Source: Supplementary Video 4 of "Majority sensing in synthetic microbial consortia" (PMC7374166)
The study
The authors build a consortium of two engineered Escherichia coli strains that communicate by quorum-sensing molecules. Each strain makes a signal that induces a repressor in the other strain; by design, this repressor acts on the other strain's own signal synthase and its fluorescent reporter. The reporters are sfCFP (cyan strain) and sfYFP (yellow strain), both tagged for degradation.

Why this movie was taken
It is one of several replicates following the consortium in a small microfluidic trap beside a media channel, where strain proportions can fluctuate. The strains were mixed equally before loading and fed continuous fresh LB with antibiotics and 2 mM xylose, without the inducers IPTG or ribose. Single panel: phase contrast (grey) merged with cyan and yellow fluorescence, x100 oil objective. Colour reports reporter expression; a dark cell could be either strain with its reporter off. One frame every 6 min; the printed clock runs from 0 to 978 min. Scale bar 50 µm.

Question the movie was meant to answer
How does reporter expression in the two strains behave over time, and how does it relate to the make-up of the population in the trap?

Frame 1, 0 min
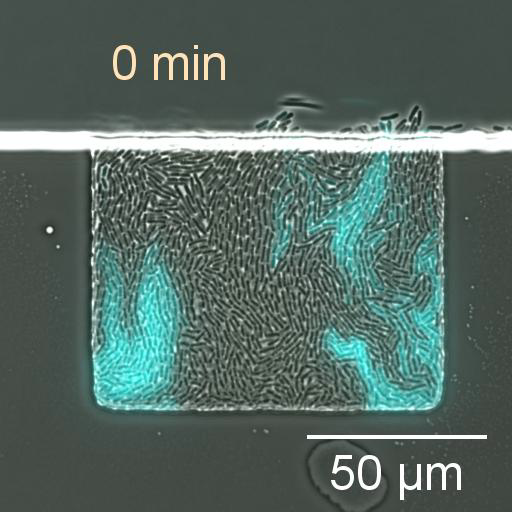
Two engineered *E. coli* strains share this trap and repress each other through diffusible quorum-sensing signals. Each strain's signal induces a repressor in its partner, which shuts off the partner's signal synthase and reporter. By design this is a toggle switch split between two populations: the strain that is signalling should silence the other and so protect its own expression. Degradation tags, together with dilution by growth, keep sfCFP and sfYFP close to current promoter activity. The movie tests whether that state holds as growth and washout change each strain's share of the trap.

The consortium now appears to be in the CFP-on state. The trap is packed with rods, and cells spill from its mouth into the channel, as expected when growing cells push their neighbours out. sfCFP marks a minority of cells, in a back corner and in winding streaks along the opposite side, while no YFP is evident. The CFP domains have sharp edges, which fits related cells staying together; a small signal should spread across a trap this size within seconds to minutes. The dark majority is therefore probably mostly repressed YFP strain, although silent CFP-strain cells cannot be excluded. If so, a minority is holding the majority off.

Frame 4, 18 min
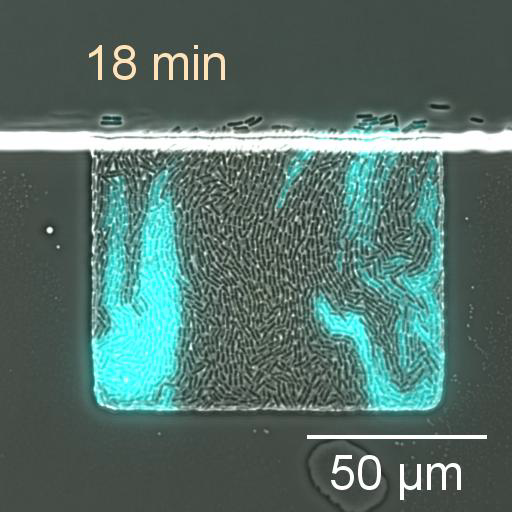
The CFP strain is strengthening its on-state: sfCFP rises steadily in the back-corner lineage and more modestly in the opposite streaks. Over 18 min, growth and tagged degradation should have lowered a reporter that was no longer being made, so synthesis must exceed loss. Probably little repressing signal arrives from the YFP strain, whose reporter remains undetectable, as a mutual-repression loop would predict. Slower growth or longer residence could also help the back corner brighten most.

Growth is meanwhile redistributing lineages. The back-corner domain lengthens by about 20 µm toward the mouth, keeping its width and sharp edges, which implies a doubling time near half an hour if growth is uniform. Its extension is therefore mostly division and pushing, with no sign of dark neighbours switching on. CFP-on streaks near the mouth shorten as their cells are carried out. Cells along the back wall seem best placed to seed the future population, and both CFP-on and dark cells occupy it.

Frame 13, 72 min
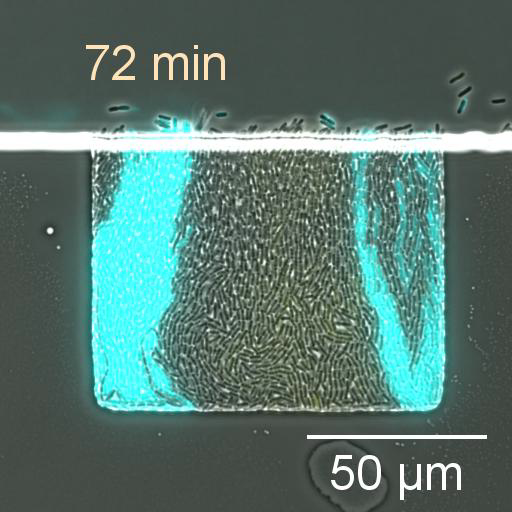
The YFP strain is beginning to escape repression. From about 48 min a faint YFP signal builds in the formerly dark central block, strongest toward its middle and back and weaker beside the large CFP domain. This supports the earlier guess that much of the dark majority is YFP strain, but the CFP minority's hold on it is incomplete. CFP has not fallen in return: its domains stay bright, so both reporters are now on, though very unequally. Probably the YFP strain makes too little signal so far to repress its partner. Its patchiness could reflect a shallow signal gradient or differences between lineages.

Growth is sorting the strains into lanes. The tip of the CFP streak from the opposite back corner speeds up as it nears the mouth, reaching it by 54 min, which fits a doubling time near half an hour. Winding lineages straighten or wash out. Along the back wall the CFP-on share barely changes, so YFP's rise has no obvious cause in strain proportions yet.

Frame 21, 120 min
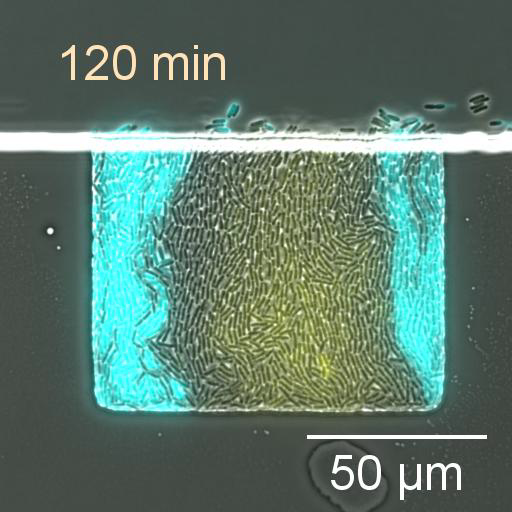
The YFP strain continues to escape repression: YFP climbs steadily through the central block and reaches toward the mouth, so synthesis now exceeds loss by growth and degradation. Cells within roughly 10-15 µm of either CFP domain stay nearly dark. That fits a local gradient of the CFP strain's signal, steeper than I first assumed, although lineage differences or some silent CFP-strain cells could contribute. One lineage near the back wall leads the rise and stays brighter than its neighbours while being pushed forward, which suggests an inherited head start.

CFP shows the first hint of yielding, with cells near the mouth looking paler on both sides while deeper cells stay bright. Repression by the YFP strain is possible, but the pattern does not establish it.

Strain shares are also shifting. Dark wedges near the side walls largely wash out, favouring CFP toward the mouth, but along the back wall the smaller CFP domain narrows from about 14 to 5 µm. Losing these founder cells should favour the YFP strain later.

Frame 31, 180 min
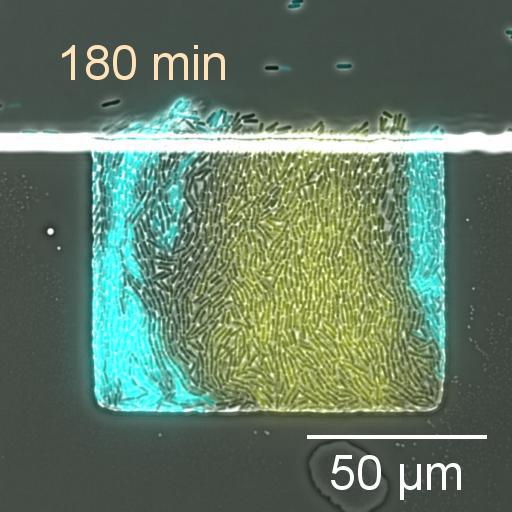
The balance is shifting toward the YFP strain. YFP strengthens and evens out across the central block, now reaching both mouth and back wall. The early bright lineage loses its lead by about 150 min without reaching the mouth, so its head start was temporary.

CFP-on cells lose ground mainly by washout. Their share of the mouth falls from nearly half to roughly a third, and the smaller domain is pushed off the back wall, as its shrinking founder group foreshadowed. The larger domain keeps its bright back corner. A CFP-on lineage beside it folds into a hook, rides toward the mouth and pales. Together with paler cells in both domains near the mouth, this fits weakening synthesis, perhaps from the growing YFP-strain signal, although conditions near the channel could contribute.

A nearly dark belt persists, wider beside the larger CFP domain. That supports local repression scaling with the number of signalling neighbours, but silent CFP-strain cells could account for part of it.

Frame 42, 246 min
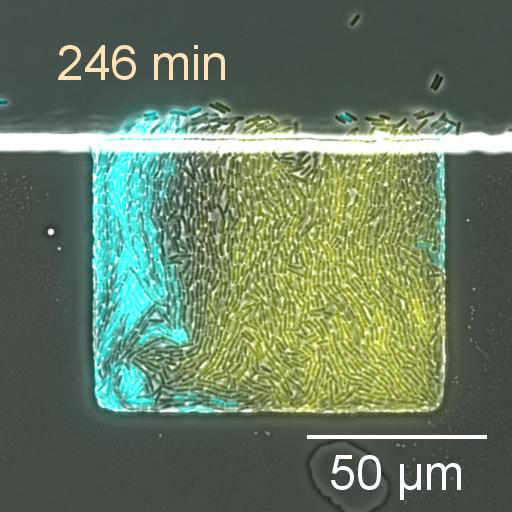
The YFP strain is now taking over space as well as expression. The smaller CFP domain, already off the back wall, drains toward the mouth until only a thin wall-side remnant is left. As it goes, YFP appears in the formerly dark flank and reaches the side wall, becoming strongest deep along it, far from the remaining large CFP domain. This supports repression by nearby CFP cells that lifts as they wash out, although some dark cells were probably replaced by YFP-on descendants. Beside the large domain, a dark belt persists toward the mouth.

That domain is being split from its founders: from about 222 min, dark cells push in near its back corner and by 246 min nearly cut the corner cells off from the lane ahead. The corner cells themselves stay bright. The invaders are probably repressed YFP strain, but silent CFP cells remain possible. The lane itself widens and stays bright to the mouth, so the earlier paling there is weak evidence for repression by the YFP strain; CFP is declining mainly through displacement.

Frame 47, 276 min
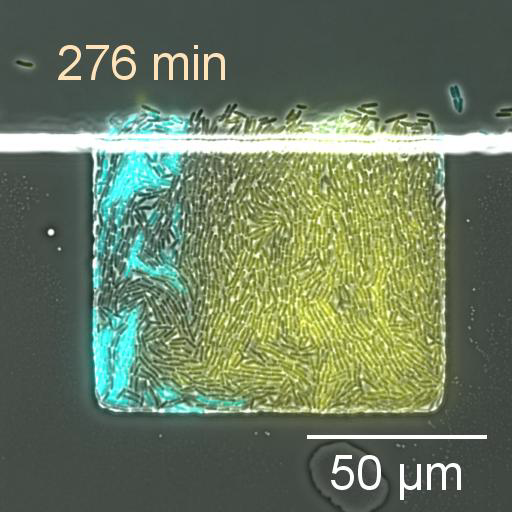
The CFP strain's territory is breaking apart, but its back-corner founders survive. Dark cells that wedged in behind the lane reach the side wall by about 264 min, so the lane ahead loses its supply of new CFP-on cells and is carried toward the mouth in fragments. Behind the wedge, the corner group stays bright and roughly doubles in length in 30 min, in line with the earlier growth estimate. The domain has lost continuity, not its source.

YFP now appears faintly across much of the formerly dark belt beside the thinning lane, while the wedge cells lying among CFP cells stay dark. Both fit repression that depends on nearby CFP-strain neighbours, although replacement by YFP-on lineages and silent CFP-strain cells could contribute. The surviving CFP patches remain bright despite the YFP-on majority, so repression in the other direction still looks weak. On the opposite wall, the CFP remnant has almost washed out.

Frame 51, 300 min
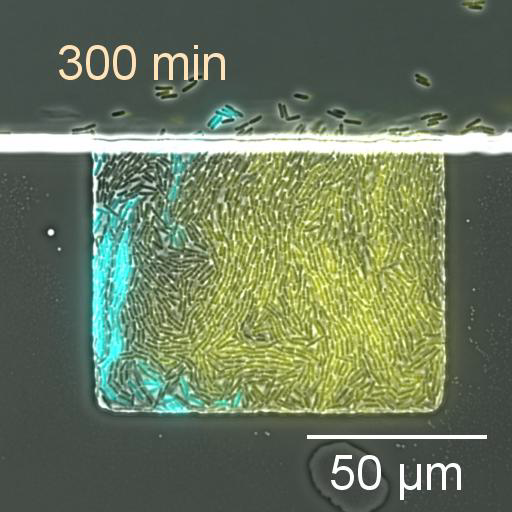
The CFP strain rebuilds its lane from the surviving corner founders while the older fragments leave. The large CFP patch at the mouth is mostly gone by 282 min, and the opposite-wall remnant is washed out by 300 min. The distance from the back wall to the corner group's front about doubles in 24 min at nearly constant width, a little faster than my earlier estimate and again explained by growth and pushing.

The dark wedge rides ahead of this lane to the mouth without gaining YFP, even as the CFP cells ahead wash out. Continued signal from the lane behind could explain that, but silent CFP-strain cells are equally possible. YFP strengthens in the central block and appears faintly nearer the lane's rear. The last stretched CFP fragment, bordered by YFP cells, looks paler, perhaps from local repression, while the lane stays bright.

At the back corner, dark cells now lie between lane and back-wall CFP cells, so the founders are again threatened.

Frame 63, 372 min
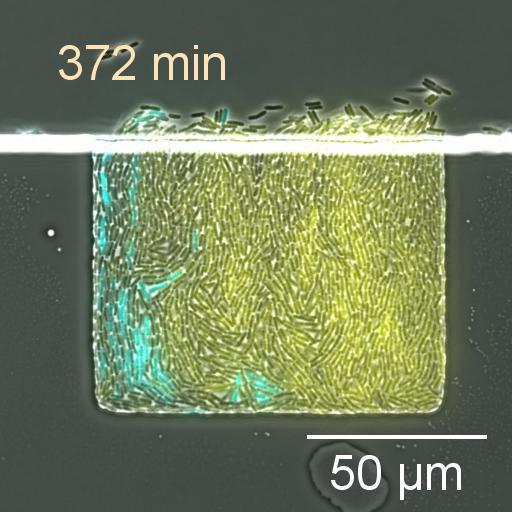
The YFP strain now derepresses close to the shrinking CFP lane. The lane reaches the mouth by 312 min, then thins as dark cells advance along the side wall and between its files, leaving single-file threads by 372 min. These intruders continue the invasion seen at the back corner, where dark cells now replace most CFP-on founders. The remaining CFP cells lie farther in along the back wall, with a separate patch surrounded by YFP cells.

The dark belt beside the lane, about 20 µm wide at 324 min, then gains YFP, and by 372 min only cells among and beside the threads stay nearly dark. This strengthens the case that repression depends on how many CFP cells signal nearby, although growth also carried belt cells out and brought in replacements.

An isolated CFP lineage pushed among YFP cells stays bright, so the paling I linked to YFP neighbours was probably not strong repression. CFP is still lost mainly by displacement.

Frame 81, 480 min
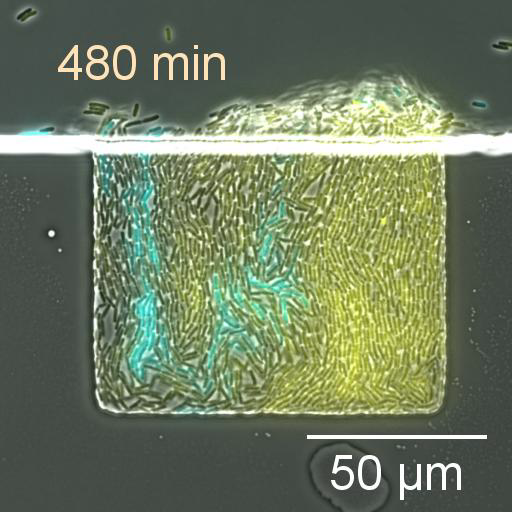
The CFP strain regains reach more than numbers, and YFP expression falls across the territory it re-enters. The patch left on the back wall proves to be a productive founder group: it lengthens from about 408 min, is pushed forward as a narrow streak, and reaches the mouth by 480 min as a second, ragged lane. Cells deeper along the side lane also refill it to the mouth. CFP-on cells nevertheless still cover only about 5% of the trap, little more than at 372 min.

Around and between these lanes, the formerly YFP-on cells become dim but rarely fully dark: YFP falls by roughly a third from about 384 min, while it stays strong in the far half. That reversal supports local, partial repression by CFP neighbours, although incoming dim lineages contribute. One YFP-bright lineage persists near the new streak until about 444 min, perhaps because reporter loss lags or its repression is weaker.

The CFP cells themselves are dimming. Even the brightest lose about a fifth between 372 and 480 min, beyond what losing stray light from neighbours explains, as expected if the YFP-on majority partly represses them. Dim cells now hold most of the back wall behind both lanes, so this recovery may not last.

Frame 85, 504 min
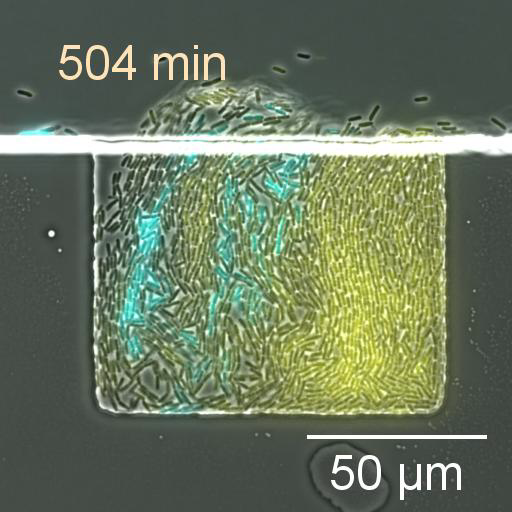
The CFP strain's rebound passes its peak as growth carries both lanes out faster than their founders renew them. CFP-on area is largest near 492-498 min and is already slipping by 504 min. The broad CFP patch of the second lane rides from mid-trap to the mouth, its distance from the back wall rising about 1.8-fold in 24 min, again a doubling time near half an hour. The side lane's thick segment advances at a similar rate while dim cells expand behind it, pushing its rear from about 10 to 16 µm off the back wall. A small CFP foothold survives on that wall, with a broken thread leading forward, so the strain can still reseed.

YFP keeps falling around the lanes as they sweep forward, by about a quarter in the middle of the trap over 24 min, and stays strongest in the far half. Cells between the side lane and its wall are nearly dark. This fits continued local repression, although dim lineages moving in contribute and silent CFP cells could be among the darkest. CFP brightness holds at its reduced level, so growth and outflow, not further switching, account for the change in CFP here.

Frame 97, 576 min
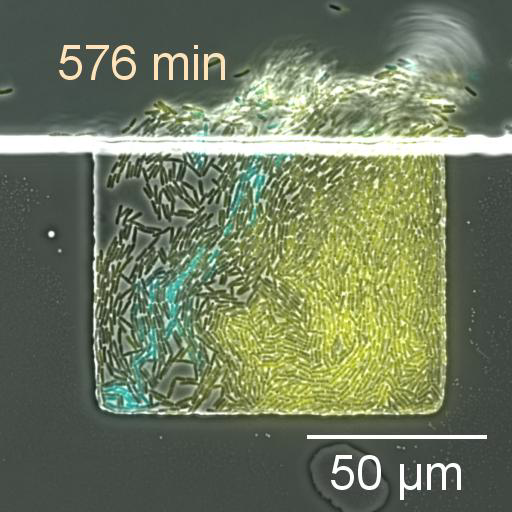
The CFP strain reseeds from the small foothold while the YFP-on population expands behind it. Both old lanes largely wash out by about 552 min. One compact CFP cluster among dark cells is carried out, moving from about 38 to 60 µm off the back wall in 24 min, close to the earlier growth estimate. Meanwhile the foothold sends forward a new slanted lane that reaches the mouth by about 570 min. Cells on the CFP side now pack loosely, and open space appears near the mouth by 576 min.

From about 540 min, bright YFP cells spread along the back wall, and the foothold shifts into the corner. Their growth probably pushes it there, with derepression in the vacated territory adding to YFP's advance. Nearer the mouth, dim cells instead spread into formerly YFP-on territory beside the lane. They dim further although CFP-on area has more than halved since 504 min, so the number of CFP-on neighbours alone does not set YFP; flow carrying dim cells there, slow recovery or silent CFP cells could contribute.

The new lane's brightest cells are about 15% duller than the old lanes' at 504 min, a possible sign of stronger reciprocal repression, though looser packing could contribute. The corner founders persist, so CFP could rebound again.

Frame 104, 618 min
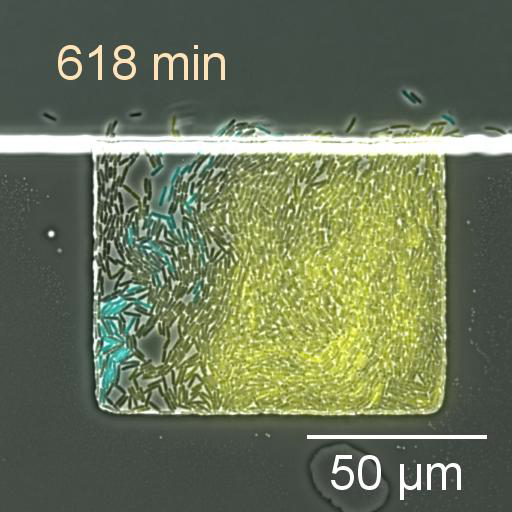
The YFP strain expands while the CFP strain extends one more lane from its corner. A YFP-bright lobe rooted near the back wall is carried from about 35 to nearly 60 µm off it by 606 min, pushing dim cells out of the mouth, and the bright block's edge then lies about 15 µm closer to the CFP side in mid-trap. YFP's gain here is therefore mostly displacement by YFP-on cells, though some derepression could contribute. Cells around the CFP lineages stay dim or dark, in line with local repression.

The corner founders, about 7 µm deep at 576 min, stretch to roughly 30 µm along the side wall, faster than the half-hour doubling predicts. Loose packing probably lets cells slide as well as divide. The older lane disperses among dark cells as it washes out. It is duller than the bright corner group, but packing still confounds any link to YFP-strain repression.

Dark cells now occupy most of the corner floor, leaving CFP only a narrow foothold there.

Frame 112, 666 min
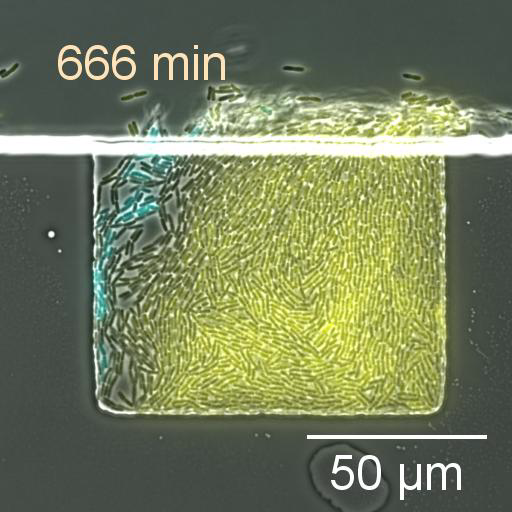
The YFP strain closes in on the CFP strain, whose last lane is losing its source. The older CFP lane and its dark companions wash out by about 648 min, when cells piled outside the mouth are swept away and briefly leave open space just inside. The corner group's front moves from about 30 to nearly 60 µm off the back wall by 642 min and reaches the mouth by 660 min, again roughly growth-driven, with loose packing probably helping. Its deep part thins to a file or two along the side wall, and dark cells now fill the corner floor behind it.

The YFP-bright territory advances some 10-15 µm, and the dim belt narrows most near the back wall. Growth of YFP-on cells probably drives much of this, with derepression contributing as nearby CFP cells dwindle. Cells beside the lane remain dark.

The lane's brightness barely changes here, so displacement explains the shrinking CFP area, but its brightest cells hold little more than half the CFP seen around 180-216 min. The rearmost file is about a third dimmer than the cells ahead, which could reflect repression by the advancing YFP strain or its thinness. Without a visible back-wall foothold, another rebound now looks less likely.

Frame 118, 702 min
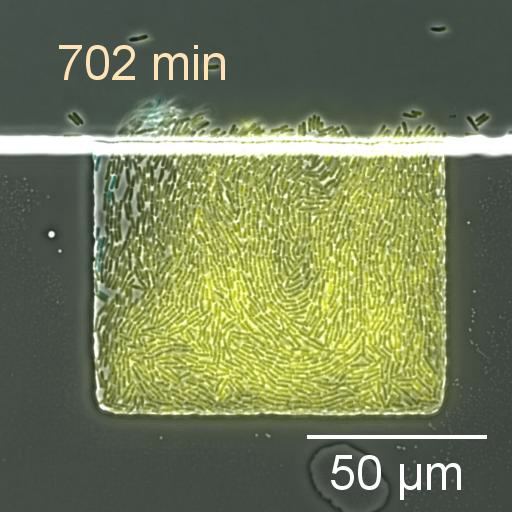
The YFP strain now reaches the side wall in back, as the CFP strain loses its last lane. The bright CFP cells near the mouth leave by about 678 min. The segment behind them slides along the side wall and exits by roughly 696 min, leaving only a few scattered cells by 702 min. The rearmost visible CFP cell moves from about 11 to 35 µm off the back wall in 36 min, faster than half-hour doubling alone predicts, so loose packing probably still lets cells slide.

As these neighbours leave, YFP appears in the formerly dark back corner. Some of those dark cells were probably YFP strain being derepressed, though YFP-on neighbours could have grown in. Dark cells nearer the mouth along the side wall remain, possibly because repressor and signal decay slowly, or because some are silent CFP cells.

The rearmost CFP file fades as it is carried forward, losing about half its CFP between 678 and 702 min, whereas the segment ahead of it stays bright until it leaves. That is at least as fast as dilution by half-hour growth, so these cells are probably making little new sfCFP. It is the clearest sign so far that cells surrounded by YFP strain shut CFP down, although the file also thins and loses stray light from neighbours.

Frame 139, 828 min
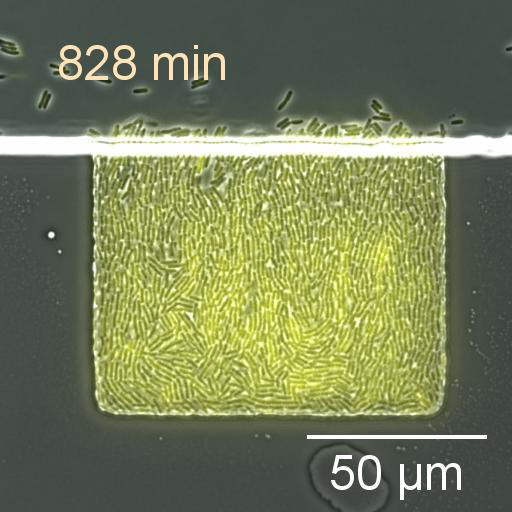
The CFP strain disappears from view, and the YFP strain settles into a trap-wide on-state. By 714 min, outflow has torn away the cells along the CFP-side wall to about 40 µm from the mouth, taking most of the dark cells with it and leaving a few faint CFP cells. The gap shrinks to about 20 µm by 720 min, too fast for growth alone, so packed cells probably slide into it, and YFP-on cells have filled it by about 732 min. The last CFP cells hold only around a third of the signal of the final bright segment before they leave, and none is visible from 744 min on. Washout thus removed the last CFP cells I can identify, after they had dimmed.

The dark belt also vanishes, as expected if its repressing signal came from CFP neighbours, though much of it left physically, so slow repressor decay goes untested. No dark patch persists through 828 min, so few silent CFP-strain cells probably remain.

YFP shows no sustained further rise, suggesting synthesis now balances loss. Cells near the mouth stay dimmer without visible CFP neighbours, so channel conditions probably matter there. Without a hidden survivor, CFP cannot rebound.

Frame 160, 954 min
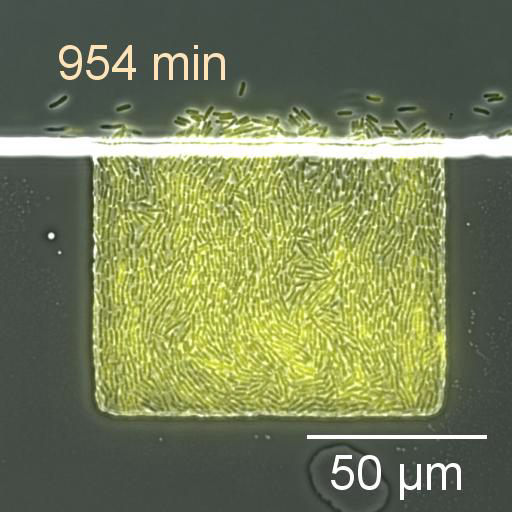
The YFP strain holds its trap-wide on-state, and no CFP-on cell reappears. At the earlier half-hour doubling estimate, these 126 min allow about four generations. Dilution alone would leave roughly 6% of any reporter no longer being made, so cells must be renewing sfYFP continuously. With no visible partner left to repress them, this is what the mutual-repression design predicts. The steadiness no longer tests the toggle, though, because one side appears to be gone.

Expression remains uneven. Somewhat brighter and dimmer patches form, are carried forward and wash out, without either kind spreading. These are probably temporary differences between YFP-strain lineages, with local packing also affecting apparent brightness. The dimmer patches do not become a persistent dark belt, which makes a hidden, strongly signalling CFP group unlikely. Fairly bright cells sometimes reach close to the mouth, as at 954 min, so channel conditions alone cannot explain the dimming I noted there.

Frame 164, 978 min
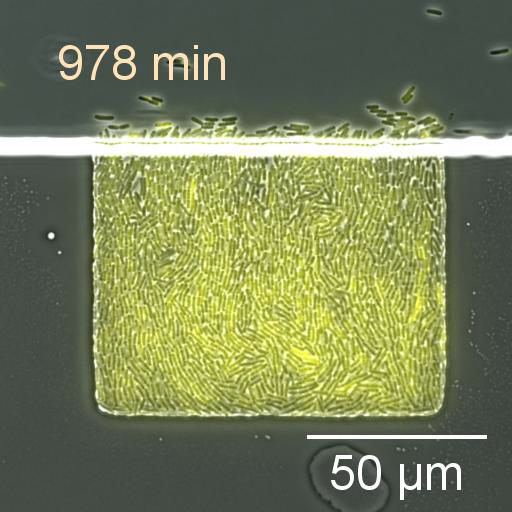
The YFP strain ends the movie as the only strain I can identify, still expressing sfYFP throughout the trap, and growth continues to renew the population. From 960 min, one brighter YFP lineage rides from about 41 to 61 µm off the back wall in 18 min, again matching a doubling time near half an hour. It stays bright close to the mouth while dimmer cells sit nearby, so differences between lineages probably contribute to the uneven expression there, alongside channel conditions.

Across this movie, YFP expression broadly follows local composition: YFP-strain cells appear dim near CFP neighbours and bright once those neighbours leave. The reverse has partial support: CFP cells dimmed by about half as the YFP strain took over, and the last file faded before it left, but no whole CFP domain went dark in place, and most CFP area was lost through displacement and washout. The final state therefore reflects one strain's apparent loss at least as much as a mutual switch. This trap alone cannot say whether the YFP strain grows faster or simply kept the better back-wall positions by chance.

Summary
Two *E. coli* strains exchange quorum-sensing signals, each designed to repress its partner's signal synthase and reporter, while growth toward the mouth continually changes their shares of the trap. At 0 min CFP-on cells cover about 30% of the trap and the rest is dark. From about 48 min YFP builds in the central block, identifying much of that majority as YFP strain, and by 180 min it fills the block except for dark belts beside CFP cells. The smaller CFP domain drains out by 300 min. The larger one fragments, but back-wall founders reseed lanes to the mouth, and at 480 min YFP-strain territory around them is dim while the far half is bright. CFP cells dim from about 372 min. As later CFP lanes lose their founders (576-702 min), YFP spreads toward that side. The last CFP cells fade and wash out, none is visible from 744 min, and YFP stays on throughout the trap to 978 min, at an estimated doubling time near half an hour.

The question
The movie answers partly. YFP follows local composition: low near CFP cells (180, 480 and 666 min) and high where they are few or gone (978 min). Its first rise, though, begins while CFP-on cells hold their largest share, over 40%, so history before imaging may matter. CFP follows the make-up more weakly and later: its brightest cells change little until about 324 min, when CFP-on area is already below 10%, lose roughly a third by 480 min and 40% or more by 576-666 min, and the last file loses about half its signal in 24 min (678-702 min). That fits partial repression by the majority and is not explained by stray light alone, although the early signal is display-limited and packing also changes. Here CFP area disappears mainly by washout before any whole domain switches off. In a replicate trap (Supplementary Video 5), by contrast, a CFP lane kept its place and went dark between about 480 and 680 min as YFP spread, so this circuit can silence the CFP strain. Without constitutive strain markers, true ratios remain unknown.

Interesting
YFP is dimmed over roughly 10-20 µm around CFP cells (180, 666 min), although homoserine-lactone-type signals, which cells do not absorb irreversibly, are expected to travel much farther (PMC8055654). Loss into the channel could keep gradients steep. Nor does the number of CFP-on neighbours set the dimming: 6-10 µm from CFP cells, YFP is about 80% of the far-side level at 372 min but only a third at 576 min, with fewer CFP-on cells. Silent CFP cells, slow recovery or looser packing could explain this. I am moderately confident in the belt, less in its cause. Constitutive strain markers and a receiver strain beside a defined sender patch would test it.

A few back-wall founders repeatedly rebuild whole CFP lanes (300, 480, 576 min), and losing them precedes the strain's disappearance. Position may therefore decide persistence, by chance or through a growth difference. In other work, *E. coli* in open-ended channels also align into lanes, and most invaders are pushed out unless they enter away from the open ends (PMC13674858). I am fairly sure of the founder effect, not of its bias. Lineage tracking, replicate traps and single-strain growth rates would separate these.

Cells pack loosely around the late CFP lanes (480, 666 min) but tightly once YFP cells fill the trap (978 min). Slower growth, altered cell shape or outflow could explain this; I am unsure which. Measuring single-cell elongation and size in mixed and single-strain traps would help.

